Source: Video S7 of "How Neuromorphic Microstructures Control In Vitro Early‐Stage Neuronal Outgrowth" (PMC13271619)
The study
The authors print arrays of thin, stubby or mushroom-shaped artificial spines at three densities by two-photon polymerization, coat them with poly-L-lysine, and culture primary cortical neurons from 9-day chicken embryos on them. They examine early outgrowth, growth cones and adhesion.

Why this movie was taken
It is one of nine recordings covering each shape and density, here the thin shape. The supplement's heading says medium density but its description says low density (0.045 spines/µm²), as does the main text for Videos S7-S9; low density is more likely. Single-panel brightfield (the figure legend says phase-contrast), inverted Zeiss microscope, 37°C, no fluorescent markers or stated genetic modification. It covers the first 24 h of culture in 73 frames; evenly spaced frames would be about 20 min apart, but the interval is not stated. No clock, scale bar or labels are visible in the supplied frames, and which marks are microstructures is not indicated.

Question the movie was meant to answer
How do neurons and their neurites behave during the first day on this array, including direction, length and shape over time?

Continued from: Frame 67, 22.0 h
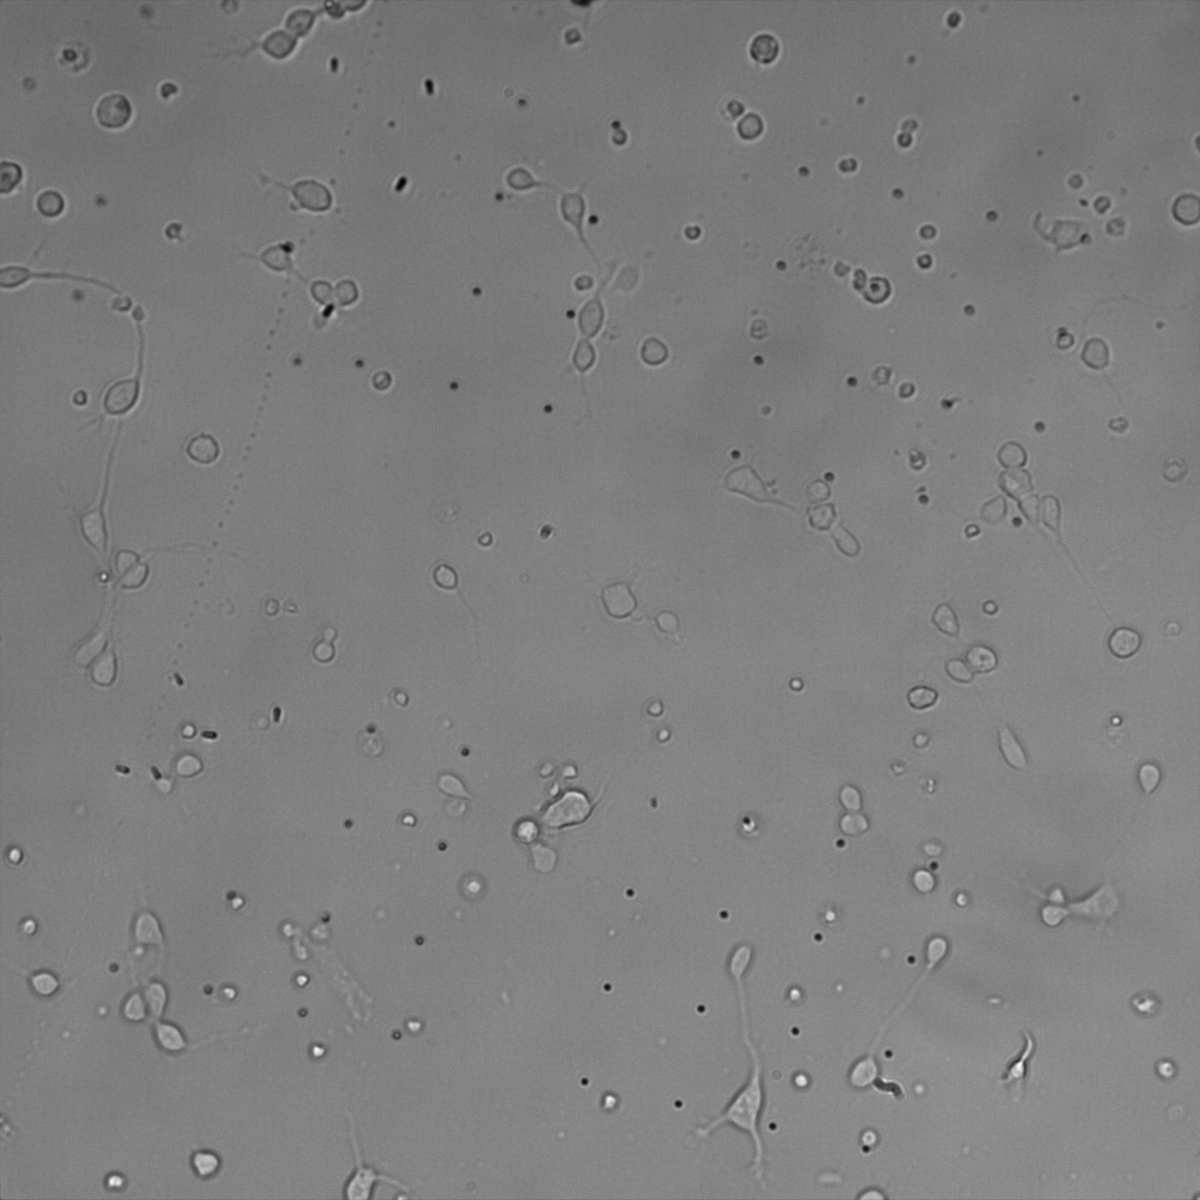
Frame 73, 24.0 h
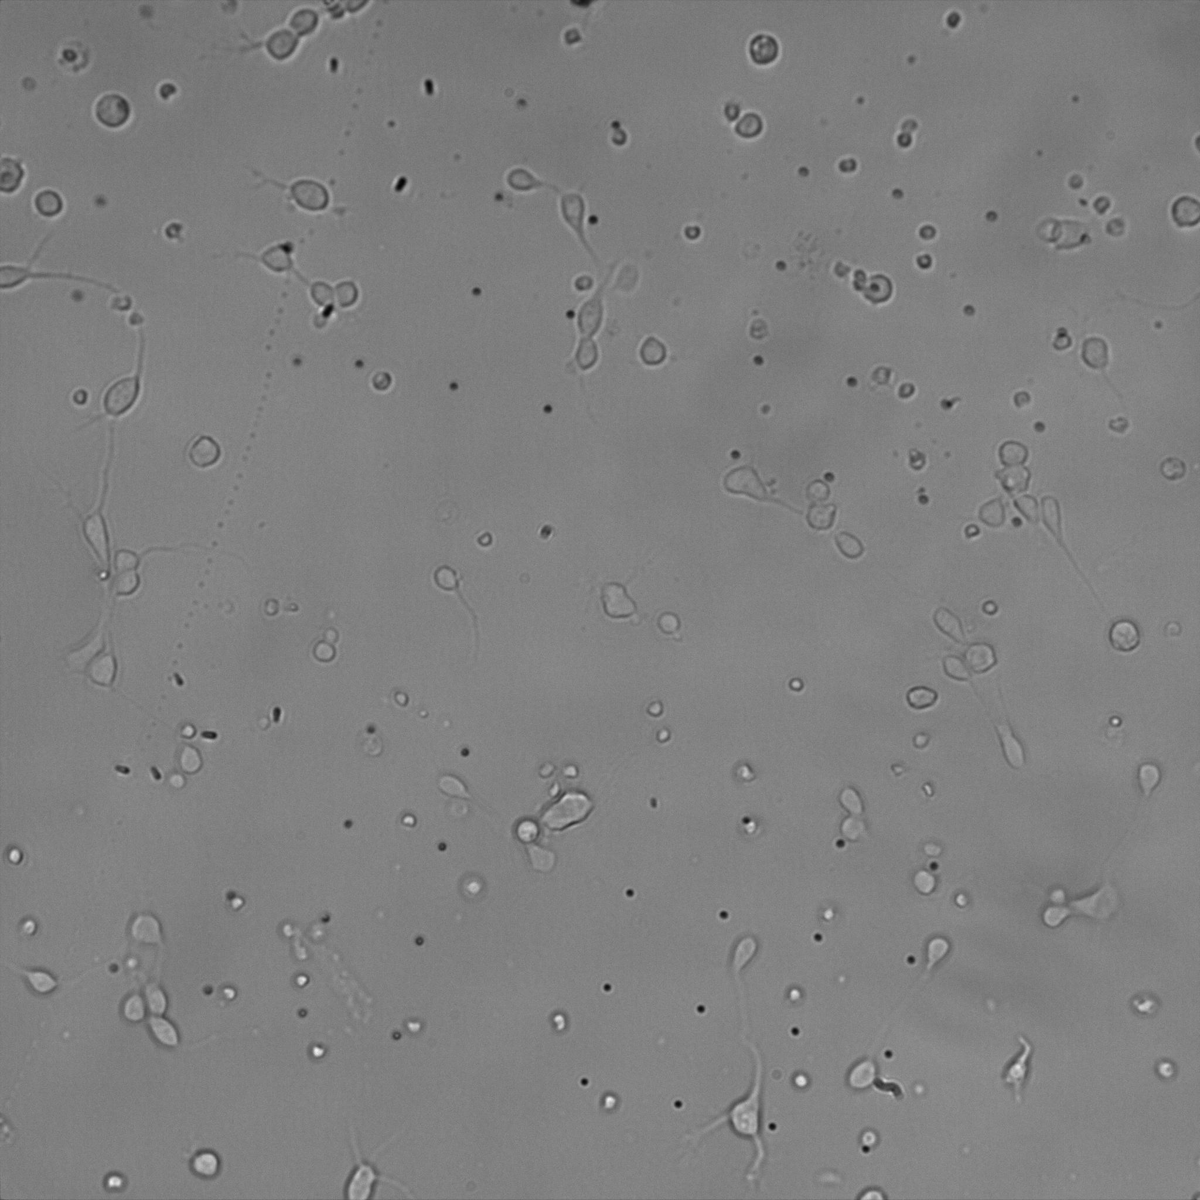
The neurons end the first day still mixing growth, consolidation and partial withdrawal. On the right, the spindle neuron's faint link to the group above has become two distinct strands, clearest by 24.0 h, while a soma in that group elongated toward its neighbours until they touched, probably pulled by tension along a short process. The teardrop cell beside the right-hand multipolar neuron tapers into a clearer link, and the right cluster's advancing neurite now appears to reach its round target.

A lower soma of the left hub has sent a fine process outward since about 23.0 h, reaching a small round body, and the lower-left newcomer has become spindle-shaped between its two neurites. Meanwhile the lower multipolar soma rounded as its upper link thinned, suggesting partial withdrawal. The square neuron near the centre still has its small partner and a few fine, spread processes.

Over the day, outgrowth stayed asynchronous and many cells remained round. Neurites often ended on cells. The new hub process crosses the irregular dotted line without turning, and the long links mostly pass between the dots, so topographic guidance is not demonstrated here.

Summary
Chick cortical neurons rebuild polarity after dissociation. In other cultures, actin-driven growth cones advance neurites, microtubules consolidate them, and actomyosin tension straightens or retracts them and can pull somata along. Markers for these were not imaged, so I infer them from shape and movement. At 0.0 h most cells are round and only a minority bear neurites. By 8.7 h, somata moving along existing processes and new contacts have built a left-hand hub, while the lower multipolar cell has grown three stout arms. By 14.3 h a lower-right neuron has reached a round cell several soma diameters away, and by 16.0 h the multipolar cell is joined to another. One lower-right link disappears at 14.3 h and is back by about 15.3 h, but most links, once made, persist even when faint. After 19.0 h the left hub's bowed link straightens, mostly by 20.7 h, as a soma moves up it. At 24.0 h new neurites persist in the right cluster, the multipolar cell's link has thinned, and many cells remain round. Times assume even 20-minute spacing.

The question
The movie answers this partly. Neurites emerge asynchronously and grow from stubs to several soma diameters (0.0, 8.7, 14.3 h). Cells become teardrop, spindle or multipolar, and processes bow, kink, straighten, branch or withdraw (8.7, 11.7, 22.0 h). Directions vary between cells, and many of the longest processes end on other cells, although persistent links are easiest to notice and chance contact was not excluded. The dark dots are very probably the printed spines: the medium-density field of the same dish shows similar dots at a third of the spacing. Here they lie about three soma diameters apart, and most long links run between them at varied angles to their rows; one neurite passes close to a dot without stopping (14.3 h). The separate dotted line is irregular and single, so it is probably not an array. Guidance by thin spines is therefore neither demonstrated nor ruled out: there is no flat control, few neurites meet a dot, and fine neurites fade as focus drifts.

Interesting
First, somata advance along neurites in bursts separated by pauses: at the left edge after 5 h (about two soma lengths in an hour), in the right cluster from 8.0 to 9.3 h, and at the upper left from 10 to 11.3 h. A hub soma even reverses, moving down at 14.3 to 15.0 h and back up after 19.0 h. This could be migration-like nuclear translocation or a tug-of-war between neurites. I am confident of the movement, less so of the mechanism. Nuclear, centrosome and myosin imaging with blebbistatin would test it.

Second, some round cells become pointed toward neurites that reach them, including the partners of the lower multipolar and lower-right teardrop neurons (14.3 to 18.7 h). Contact could pull on these cells or polarise them. Confidence is moderate, because the first already had a short process. Laser-cutting the link would separate tension (recoil) from lasting polarity.

Third, granular or lobed cells do not share one fate. A right-cluster cell blebs and rounds up repeatedly (3.3 to 6.7 h), and another beside it fragments and condenses (15.7 to 17.3 h). The large central cell turns ragged by 14.3 h, then is compact and smooth with at most a faint process by 24.0 h, which could be death or reversible retraction. A viability dye with caspase and neuronal or glial markers would distinguish fate and identity.

